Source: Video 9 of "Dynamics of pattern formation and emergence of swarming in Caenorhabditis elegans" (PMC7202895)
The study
The authors film large numbers of worms on bacterial food while controlling the oxygen around them, and combine this with oxygen measurements and a mathematical model. They ask how oxygen sensing, worm density and bacteria affect the way the animals move and distribute themselves.

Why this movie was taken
It follows npr-1 mutant worms, which differ from the laboratory strain N2 in oxygen response, as ambient oxygen is changed. Single greyscale panel, no fluorescent marker; worms appear dark on a pale agar surface. In related movies the paper identifies the circular region as the bacterial lawn; the lawn is probably E. coli OP50, but this is not stated for this movie. The green box gives the set ambient oxygen (7% in the first frame, 20% in the last). Oxygen was set by an O2/N2 gas mixture in a plexiglass chamber. No clock or scale bar is printed; frame interval, worm number and duration are not given.

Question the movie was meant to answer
How does the distribution of npr-1 worms on and around the food change, if at all, with ambient oxygen and over time?

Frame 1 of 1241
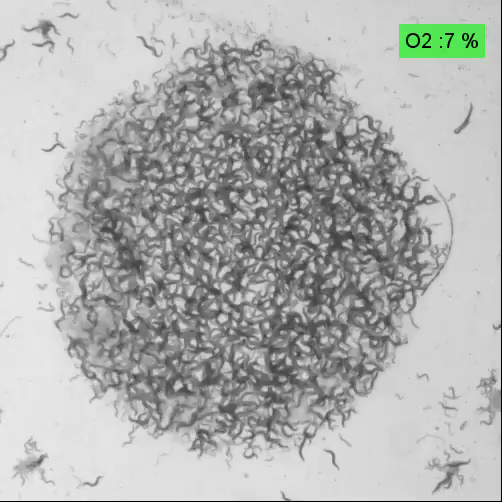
The system is a crowd of npr-1 worms, probably over a thousand, sharing one bacterial lawn that is both their food and, with their own respiration, a sink for oxygen. In other work, C. elegans senses oxygen through the URX, AQR and PQR neurons, where soluble guanylate cyclases (GCY-35/GCY-36) bind O2 and drive cGMP signalling. URX feeds the RMG hub interneuron, which the neuropeptide receptor NPR-1 holds down in N2; with NPR-1 lost, worms respond strongly to 21% O2 (PMC4440410) and slow at intermediate levels, roughly 7–10%. Because a dense group respires faster than oxygen diffuses in, crowding can itself create a low-oxygen refuge. Raising ambient O2 probes whether this feedback redistributes the animals.

At 7%, near the known preferred range, the worms occupy almost the whole lawn as a loose mesh, with bare gaps about a body width across between bent bodies and no large compact cluster. Whether this is their settled state at 7% or a carry-over from an earlier oxygen level cannot be told yet. Food probably holds them: the density drops sharply at the lawn edge, leaving only stragglers and a few small knots on the surrounding agar. One frame cannot show their speed.

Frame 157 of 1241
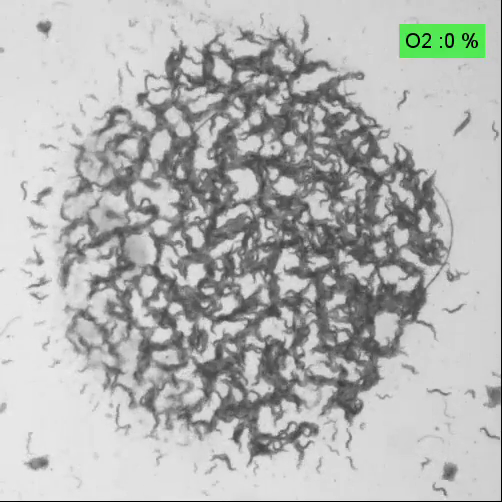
The worms are switching between two collective states, a fast even mesh and a slow network, and ambient oxygen appears to set which one forms. At 7% the mesh first quieted within about 15 frames and then drew into strands around open holes, as expected for worms slowing near their preferred oxygen; the restless starting mesh resembled the later one at 0%, so it was probably a carry-over from lower oxygen. After the drop to 0% the strands lasted about ten frames, then dissolved into single worms that moved so vigorously that almost nothing kept its place from one sampled frame to the next, three frames apart. At 16% the crowd quieted again within about ten frames and the network regrew, with thicker, darker strands and larger holes. The small knots on the bare agar loosened and tightened in step.

This fits a feedback in which crowded worms deplete oxygen locally, slow down there and gather more neighbours. Near 0% there is little gradient left to follow, and hypoxia avoidance probably drives the fast movement that scatters them. The current frame, at 0% again, still shows the thick, quiet network, presumably because gas exchange and the worms' response lag the switch, as before. The worms remain largely on the lawn throughout.

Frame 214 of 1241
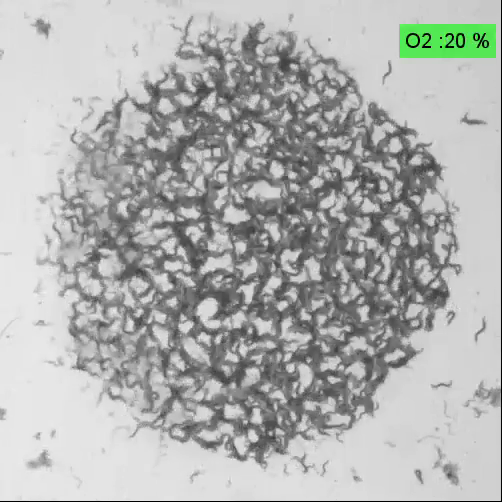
The worms have dispersed under 0% oxygen for a second time and are now re-forming the network at 20%, which strengthens the case that oxygen switches the pattern. Early in the low-oxygen period the strands loosened into single worms, which filled the holes and spread out to the previously exposed lawn edge. The fine mesh then persisted until the switch, with worms moving so fast that their arrangement was almost wholly replaced between sampled frames. Some six to ten frames after oxygen returned, the crowd abruptly slowed and broke up into strands around many small holes.

The new holes are mostly not where the old ones were, so the worms probably self-organize rather than follow fixed features of the lawn. Slowing at 20% is notable, because in other work isolated npr-1 worms are aroused by 21% oxygen (PMC4440410); crowded patches, together with the bacteria, have probably already respired themselves into a lower-oxygen zone. The holes are smaller than in the 16% network, perhaps because this pattern is younger; whether it coarsens will test that. Contact-driven attraction could also contribute.

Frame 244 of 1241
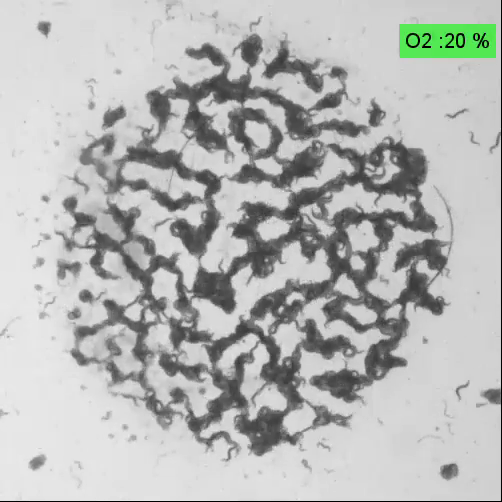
The young network is coarsening at a steady 20%, passing the test set in the last note: its small holes marked an early stage. Worms vacated the gaps and crowded into thicker, darker strands. The area the crowd covers fell by about a quarter, so worms in the strands are probably partly stacked on one another. Neighbouring holes merged into long bare lanes, while nearly all the strands stayed linked and only a few stripes began to separate. The gaps opened fastest in the first half of the interval; the strands went on thickening to its end. A compact aggregate that formed early near the centre persisted.

This fits local oxygen depletion: a thicker strand probably holds a lower-oxygen interior that slows and retains worms, while those exposed to 20% move on until they hit a group. Bodies still project from the strand edges, so the aggregates remain active rather than frozen. As strand width is still rising, any balance between respiration and oxygen diffusion has not yet been reached. Small groups outside the lawn also tightened into knots, so clumping does not require the main lawn, though stray bacteria or direct contact could contribute.

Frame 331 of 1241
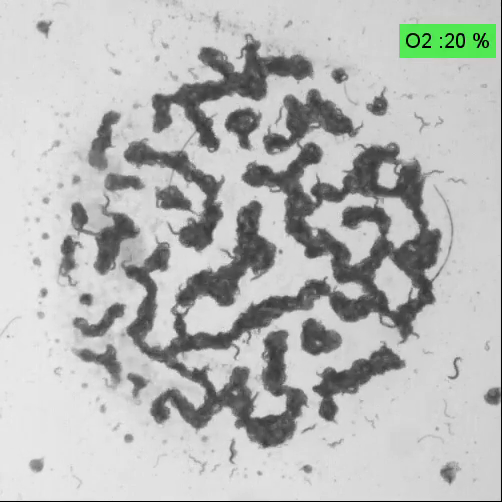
The aggregates keep coarsening at a steady 20%, with strands widening by about a third over this interval. Worms left thin bridges and small loops for thicker neighbouring strands, merging the bare gaps into wide lanes. The network, almost fully linked at the start, has split into about a dozen groups: a few long, branched bands plus separate islands. The central aggregate lost its link toward the right side of the lawn and lengthened into a thick diagonal band, while the ring above it closed into a knot with a small hole. Most links were lost in the first half; later the bands mainly smoothed and shifted, though a new bridge formed on the right.

Fewer bodies now project from the smoother edges. Worms at thin, better-oxygenated sites are probably more likely to leave, while thick interiors retain theirs, so large groups grow at the expense of small ones, much as domains coarsen in phase separation. Contact adhesion could also smooth the edges, and uneven bacterial depletion could steer the bands. In a related movie of this study, fluorescent bacteria are concentrated inside npr-1 groups, so food gathered with the worms may help hold them too.

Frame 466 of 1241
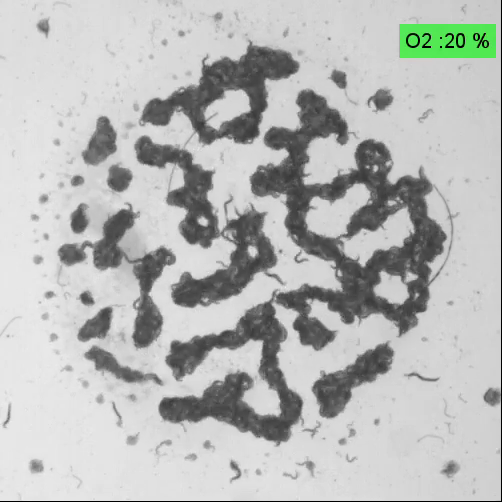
The worms are passing from coarsening to remodelling. At a steady 20% the strands still widened by roughly a sixth, but more slowly than before and mostly before about frame 430, and the number of separate groups stayed near a dozen because bands joined and broke at similar scales. The long lower band fused with the right-hand network, captured the vertical stripe below it, lost its link to the left side and finally parted near that junction. The small ring above the centre rounded up and was absorbed by the upper band, enclosing a new hole. A hook-shaped island detached on the right and later rejoined, while left-side strands shortened into compact islands, several of which persisted.

The central aggregate stayed put, but its upper end finally frayed into projecting worms and a hole opened inside. Worms therefore still exchange positions within groups, probably because respiration holds them collectively without fixing individuals. The levelling of strand width, now about one body length, would fit a balance between respiration and oxygen diffusion. Local exhaustion of bacteria could also be loosening some patches, but food is not measured here.

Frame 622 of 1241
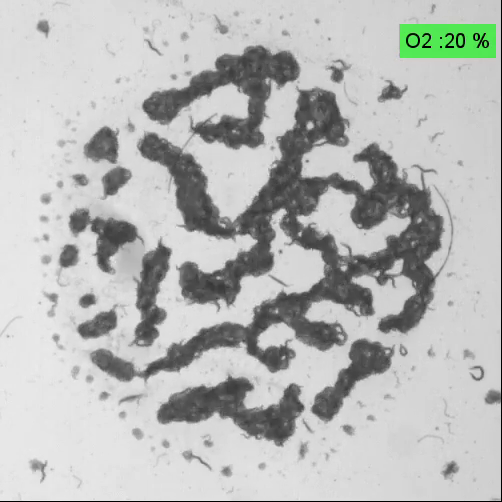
The worms keep rewiring a pattern whose strand width barely changes, which supports a balance between local respiration and oxygen supply at a steady 20%. The central aggregate fused early with the band to its upper left, making a thick S-shaped strand. That strand bulged toward the right-hand network and joined it late, while its link to the upper-left band thinned. The network's diagonal strand broke from its upper trunk, then nearly closed the gap again.

Elsewhere, the lower band quickly regained its right-hand link, lost the stripe to the bottom aggregate and later grew a thin neck to a left-side island. The upper loop opened into a hook.

Merging therefore does not lead to one ever-larger mass. Worms probably redistribute along joined strands, leaving thin, better-oxygenated sites and reinforcing sheltered ones; contact could bridge neighbouring tips. Gradual food depletion may also shift the bands, but the small left-side islands mostly persist, so no directed migration of the whole crowd is evident yet.

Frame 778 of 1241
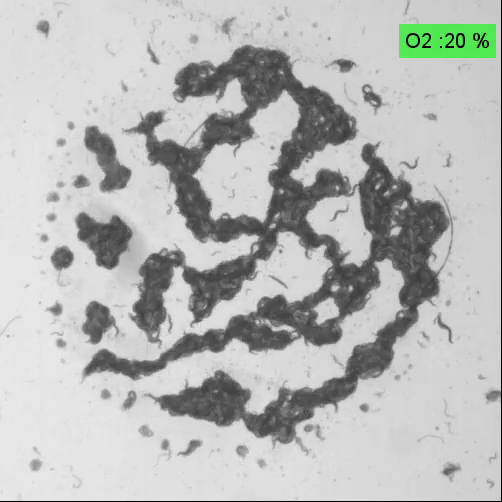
The worms keep exchanging links at a steady 20% without packing into one mass, and many bands now look looser inside. About midway through, the upper band fused with the top of the central strand and its hook met the left-hand arm, closing two loops. Soon afterwards the central strand lost its bridge to the right-hand network, leaving a stub. The lower-right stripe joined that network above and the bottom aggregate below, forming a long arc near the lawn edge. Some central links broke and re-formed.

Small left-side islands also merged into fewer, larger ones, so the persistence I stressed last time was only temporary.

Pores have opened within the upper-right and right-hand bands, and more single worms cross the gaps. Local respiration probably still retains groups, but their members may be moving faster or packing less tightly. Bacterial depletion could cause this, though food is unmeasured. The crowd as a whole still shows no consistent direction.

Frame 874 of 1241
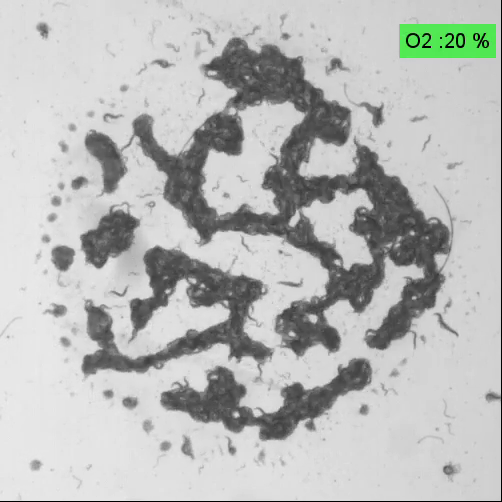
The worms keep rewiring the network at a steady 20%, with old links failing as new ones form and no net growth toward one mass. Early on, the central stub reached the right-hand network and thickened into a lasting bridge. The strand below the centre then thinned at its neck, detached, and fused with the vertical island to its left. Its free end soon turned down and joined the lower band, which had separated from the right-hand network, briefly touched it again and parted. Late on, the long arc near the lawn edge broke, and its tips drew back into blunt, rounded ends.

Worms at thin necks are probably exposed to more oxygen and leave, while free tips meet neighbouring groups and are retained; contact could help bridge them.

Many pores in the upper-right and right-hand bands have filled, so the looseness in my last note was a fluctuation rather than steady loosening. That weakens the case for food depletion dispersing the groups, and the crowd still shows no shared direction.

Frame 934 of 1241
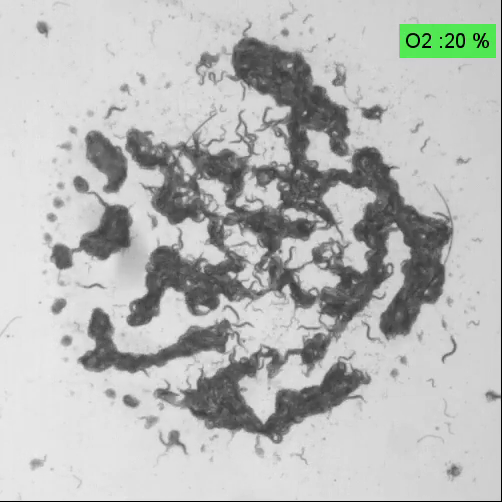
The aggregates in the middle of the lawn are now breaking down into a loose mesh of moving worms, the first large-scale loss of compact structure at a steady 20%. Worms began to stream out near the gap below the centre, then from the upper-left arm. Late in the interval the central strands split into small, porous clumps, and singles spread across the bare lanes. The upper-right and right-hand bands, the lower-left band and the left-side islands stay dense.

That regional pattern argues against a chamber-wide oxygen change, since the 0% dispersal was lawn-wide. My last note probably discounted food depletion too soon: if the centre is grazed down, bacteria respire less there, so crowding holds oxygen low less effectively. In other work, npr-1 worms also aggregate mainly on food and roam faster without it. The outer groups may still have food, though bacteria are not measured. A large fluctuation remains possible; whether the front spreads outward will help decide.

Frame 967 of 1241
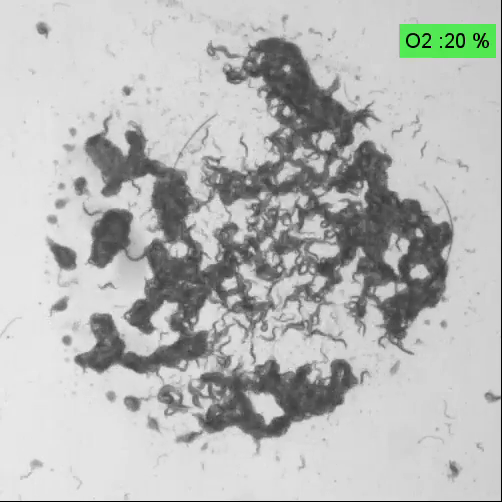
The loosening has spread: worms now fill the middle of the lawn as a porous mesh, so the breakdown looks less like a brief fluctuation. It was not a smooth decline. Central worms first rebuilt short-lived compact strands, and then, in the second half of the interval, these split into singles and small clumps. The underside of the upper band and the left end of the bottom aggregate also became porous late on, and many worms now cross the gap below the centre.

Elsewhere packing increased. The upper-left island fused with its neighbouring arm, the strand left of centre became a dense column, and the right-hand bands merged into a broad, holed mass, probably taking in worms from the centre.

This fits grazing that starts centrally, weakening bacterial oxygen consumption and the slowing effect of food while the periphery still retains worms. In other work, lawn borders often carry thicker bacteria. Food is still unmeasured, and the uneven spread shows no single outward-moving front.

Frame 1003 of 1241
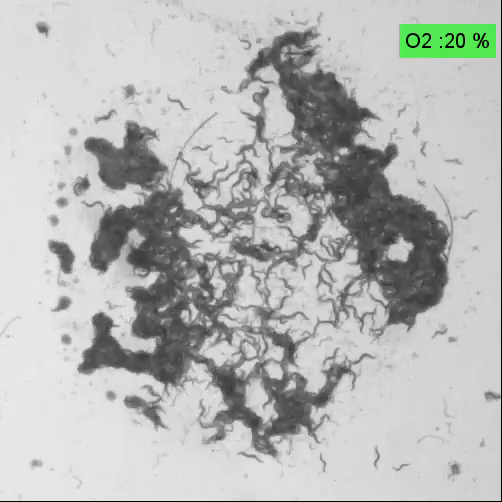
The crowd is separating into two states at a steady 20%: dense flank masses and a sparse, active centre. The central mesh kept its small clumps early on, then thinned to mostly single worms and chains about one body wide. Meanwhile, worms on the right closed most of the pores and joined the upper and right-hand bands into one thick crescent with a single hole. On the left, the column and the neighbouring island fused, although the upper-left island lost its link.

The centre probably no longer holds worms in groups: with few bacteria left, local oxygen would stay high and food would slow the animals less. Those reaching a flank are probably retained by crowd respiration, perhaps with remaining food.

The bottom aggregate also opened into narrow, ragged strands, and the upper band's tip frayed. My contrast between a loosening centre and a retaining periphery was therefore too simple; patchy grazing fits better, though food remains unmeasured. A few singles wander beyond the bottom edge, but there is no mass departure.

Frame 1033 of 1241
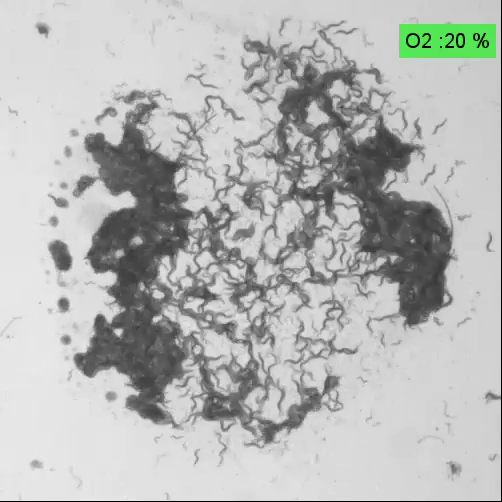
The sparse state has now spread into the upper flank. The upper half of the right-hand crescent, one solid mass in the last note, first opened pores, then frayed from its tip. It is now a holed mesh, with single worms spilling past its upper edge and into the formerly bare upper-left sector. The two-state split I described is therefore not fixed: a dense flank can itself loosen.

The remaining groups packed tighter. Worms lower in the crescent closed its large hole, and those on the left filled gaps until the upper-left island, column and lower arm joined into one nearly continuous mass, mostly in the second half of the interval. Centre worms stayed dispersed, and the bottom aggregate thinned to ragged strands near the lawn edge.

At a steady 20%, this sequence fits food running out patch by patch: worms released from grazed areas probably roam until crowd respiration or remaining bacteria slow them elsewhere. A purely crowd-driven rearrangement remains possible, since food is unmeasured.

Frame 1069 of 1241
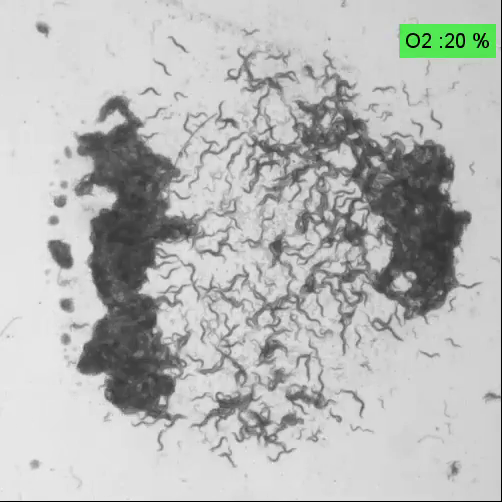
The crowd is resolving into two compact lateral masses facing each other across a field of roaming worms. Both masses lost ground on their inner sides. The left one became a narrower, smoother column after its neck nearly parted midway and then refilled. The right one first loosened along its inner edge, then repacked nearer the lawn margin. Its upper lobe stood off behind a deepening notch until worms filled the gap late on, fusing the two, and a new hole opened at its lower end.

The rest of the upper flank thinned to a mesh, and the bottom aggregate dissolved into singles and small clumps, so the sparse state now reaches the lawn's upper and lower margins.

At a steady 20%, inner-edge loss fits grazing that advances outward, with worms probably retained where thicker bacteria and crowd respiration keep oxygen low. My earlier dismissal of an outward front was therefore probably too firm, at least toward the sides. Crowd rearrangement alone could still produce this, and few worms have left the lawn area.

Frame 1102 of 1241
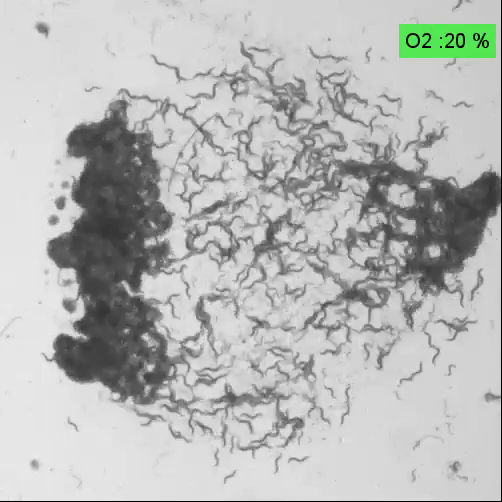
The two lateral masses are now travelling outward, so aggregates can move as groups, and my earlier emphasis on a crowd without directed migration no longer holds for the flanks. On the right, a small outward bulge became the leading tip of a dense wedge, which advanced steadily about two body lengths, well past the lawn border, and reached the limit of view. Its trailing side opened into a lattice of holes, and its lower end unravelled into single worms. On the left, worms closed the notches, the mass shifted and broadened toward the outer knots, and by late in the interval it had absorbed the largest of them, while its inner edge became more porous.

In other work, the onset of npr-1 swarming coincides with local food depletion, and the cluster disperses once food is gone (PMC6522220). Here, worms at the grazed rear probably leave, while those at the front are retained by crowd respiration together with bacteria: in a related movie of this study, fluorescent bacteria are concentrated inside moving npr-1 groups, so a swarm may carry food onto bare agar. Contact could contribute. The centre stays dispersed.

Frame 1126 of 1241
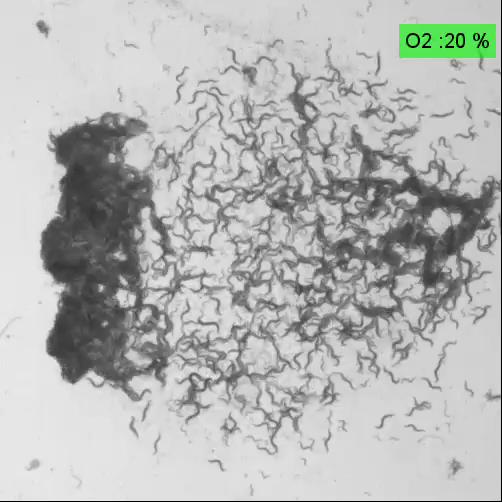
The two travelling groups now have different fates: worms on the left keep advancing as a compact mass, while the right-hand wedge is coming apart. On the right, pores enlarged and the trailing lattice frayed first. Worms briefly repacked near the tip midway, then it broke into strands around open holes, and late on the tip itself turned ragged. The mesh between it and the centre grew denser, so many released worms probably turned back inward, though some may have left the view.

Worms on the left shifted outward and took in the remaining small outer knots. Their inner edge held fairly well at first, then split late into loose strands, with a notch opening near the upper end.

Beyond the lawn, crowd respiration alone probably cannot hold a group for long at 20%, and any bacteria the right-hand group carried have probably been used up. The left mass may still have bacteria at its front, or simply enough worms to keep its interior low in oxygen; food remains unmeasured.

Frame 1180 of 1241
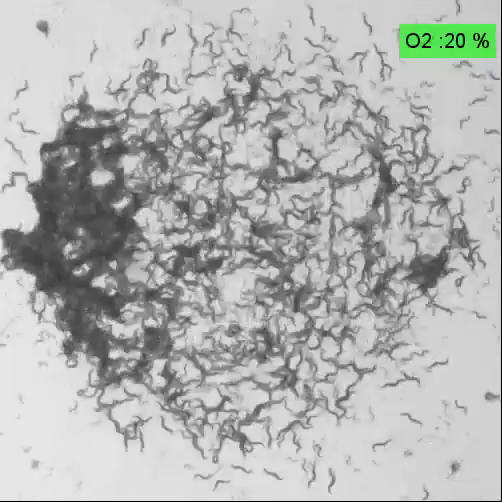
The left-hand mass is now repeating what happened on the right: it pushes outward past the lawn edge, then loosens. Worms there first filled their inner notches and packed tightly. By mid-interval the outward bulge had sharpened into a dense tip, which soon reached the limit of view. Behind it holes opened, first along the inner side and then through the whole mass, and its lower end frayed. My suggestion that this group might be sustained by food at its front or by its size therefore explains, at best, a delay.

The rest of the right-hand wedge unravelled early, apart from a small clump that re-formed late. Released worms now make the central mesh denser, with short strands and small knots, and more singles cross the surrounding agar.

At a steady 20%, an almost lawn-wide mesh shows that ambient oxygen alone does not set the pattern, as I first proposed. Depleted bacteria probably leave crowd respiration too weak to hold large groups, though food is unmeasured. Most worms still stay near the lawn, perhaps held by residual food or its chemical cues.

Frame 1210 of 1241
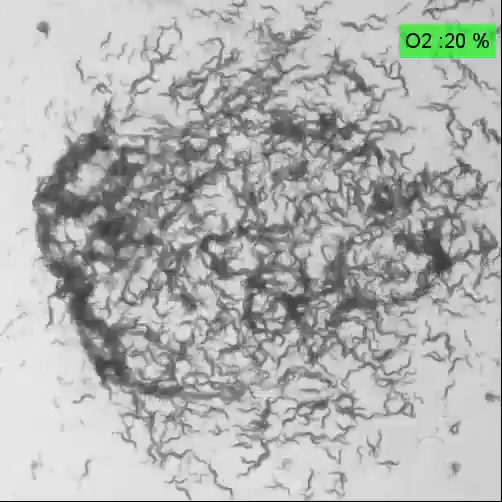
The last large aggregate has mostly dissolved, leaving a thin rim of packed worms along the lawn's left border. Its outward tip shrank back first, then holes opened on the inner side until the thick mass became a curved band. By the end that band was narrower, with a large pore in its upper part and a tail along the lower edge. Worms leaving it probably fed the even mesh that spread across the lawn, and many more now cross the agar above and to the right. Late on, the mesh regained short strands and small knots in the centre and on the right.

The rim may mark the last thicker bacteria, or worms turning back at the food boundary, with crowd respiration holding them there. The new knots at a steady 20% suggest the tendency to clump survives, though too weakly to build large masses. My last note's "most worms stay near the lawn" needs softening, since dispersal is increasing, as depleted food would predict; food remains unmeasured.

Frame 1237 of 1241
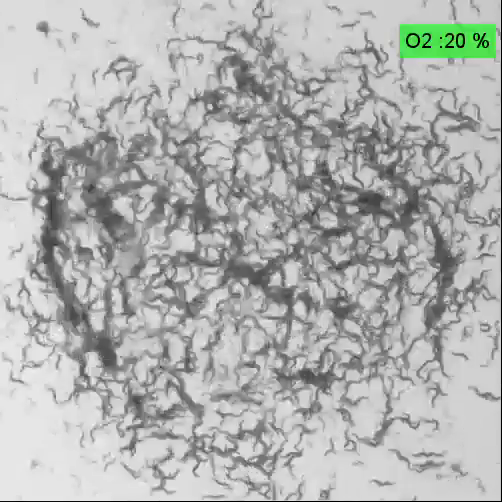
The worms have settled into a restless mesh that now spills well past the lawn, and thin rims on opposite borders are the most coherent structures left. On the left, the inner remains of the last mass scattered early. The rim itself loosened midway, then tightened again into a narrow, smoother arc with a knot at its lower end. On the right, worms first gathered into a dense, holed clump, which then opened into a similar arc. Knots elsewhere, including one in the centre, formed and dissolved without growing.

Arcs on both sides favour a shared boundary effect over a chance remnant: worms probably slow or turn back at the lawn edge, perhaps helped by leftover thicker bacteria, while crowd respiration is too weak to build a mass. Dispersal has gone further: the share of outer agar covered by worms rose by about half, most clearly on the left and below, although most of the crowd still keeps a rounded outline over the lawn. At a steady 20%, leaving a grazed patch is what food depletion predicts, though food is unmeasured.

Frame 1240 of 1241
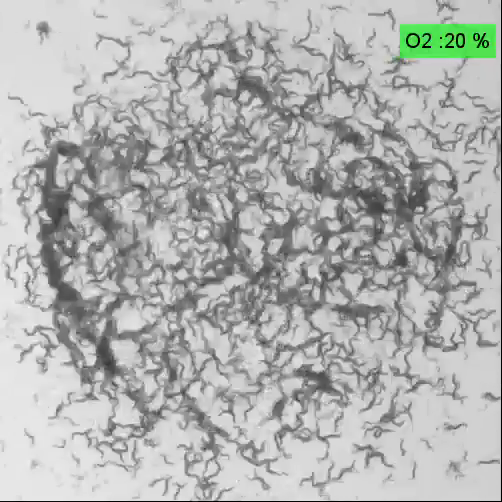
The worms end the movie as they were in the last note, as a restless mesh that reshuffles quickly while a few edge groups last longer. Over just three frames at 20%, nearly every small gap and chain in the mesh was replaced and the central knot dispersed into thin strands, so single worms are travelling far between frames. The left rim held its place and thickened along its upper half, with its lower knot still attached. Worms there are probably slowed by local conditions, or replaced as fast as they leave.

The right arc thinned into broken strands while worms clumped just inside it, so the matching arcs I took as evidence for a shared boundary effect were partly transient. Leftover bacteria on the left could explain the difference, but food was not measured. Oxygen also stayed at 20% to the end, so whether these worms would still respond to a new oxygen change remains untested.

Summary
Npr-1 worms on this lawn form a crowd whose members sense oxygen, consume it and probably slow where it is low. In other work, oxygen-sensing neurons such as URX drive this response, which NPR-1 restrains in N2. No clock is shown, so times are frame numbers. At 7% a restless mesh (frame 1) quieted and gathered into strands. Twice before frame 214, 0% dissolved the network into a fast-moving mesh; a slow network re-formed at 16% and then 20%, each change lagging the set oxygen by roughly ten frames. At a steady 20%, worms coarsened into bands about one body length wide by about frame 430, then rewired them at similar width until about 900. From about 900–934 the centre loosened and its worms became steadily more mobile. By 1069 two lateral masses remained; they moved outward, past the lawn edge, and came apart, the right from about 1102 and the left by 1180. The movie ends in a restless mesh with edge remnants and worms spreading onto the agar (1240). Local respiration probably built the groups, and food depletion probably ended them.

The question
The movie answers this partly. Changing oxygen reversibly changed the pattern: worms dispersed and moved fast at 0% and formed slow networks at 16% and 20%, over two cycles (around frames 157 and 214). Strands also formed at 7%, so aggregation is not exclusive to high oxygen, though they were thinner there. A related movie of the study supports a graded effect without the difference in age: after equal steps from 1%, npr-1 strands became widest at 21%, narrower at 16% and narrowest at 7%, with a much weaker effect in N2. Time mattered as much: at a constant 20%, worms went from bands (466) to a loosening centre (967), outward-moving masses (1102) and a mesh spilling onto the agar (1240). Ambient oxygen alone therefore does not set the distribution. Food depletion is the likeliest cause of the late change: in other work npr-1 clusters start to move as food runs out locally and disperse when it is gone (PMC6522220), and in the study's movie of fluorescent bacteria an npr-1 swarm breaks into a porous mesh after the bacterial signal fades. Here, neither bacteria nor local oxygen was measured, intermediate levels were held only briefly, and no N2 worms are shown.

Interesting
1. Worms under nominal 0% moved faster than at any other time before the late break-up, whereas in other work true anoxia (below 0.1%) arrests locomotion (PMC3873275). Residual oxygen or too short an exposure could leave them able to flee hypoxia. I am confident of the movement, not its cause. An oxygen microsensor with single-worm tracking, in wild-type and hypoxia-sensing mutants, could test it.

2. Bands kept a similar width while links broke and re-formed (about 430–900). This could reflect a balance between respiration and oxygen diffusion; contact, or bacteria gathered under the groups, are alternatives. I am confident of the width, unsure of the mechanism. Microsensor profiles across bands, and width measured at different ambient oxygen levels or with respiration mutants, would separate them.

3. Lateral masses pushed beyond the lawn, then unravelled from their trailing sides (1102–1180). The lawn border on the right, placed from a low-density movie of apparently the same plate, lies about two body lengths or more behind the farthest advance. Groups may overshoot their food and briefly sustain themselves by respiration or carried bacteria. I am confident of the movement, fairly sure of the border. Fluorescent bacteria, fresh food patches and marked worms would show whether food loss precedes break-up and whether members turn over.

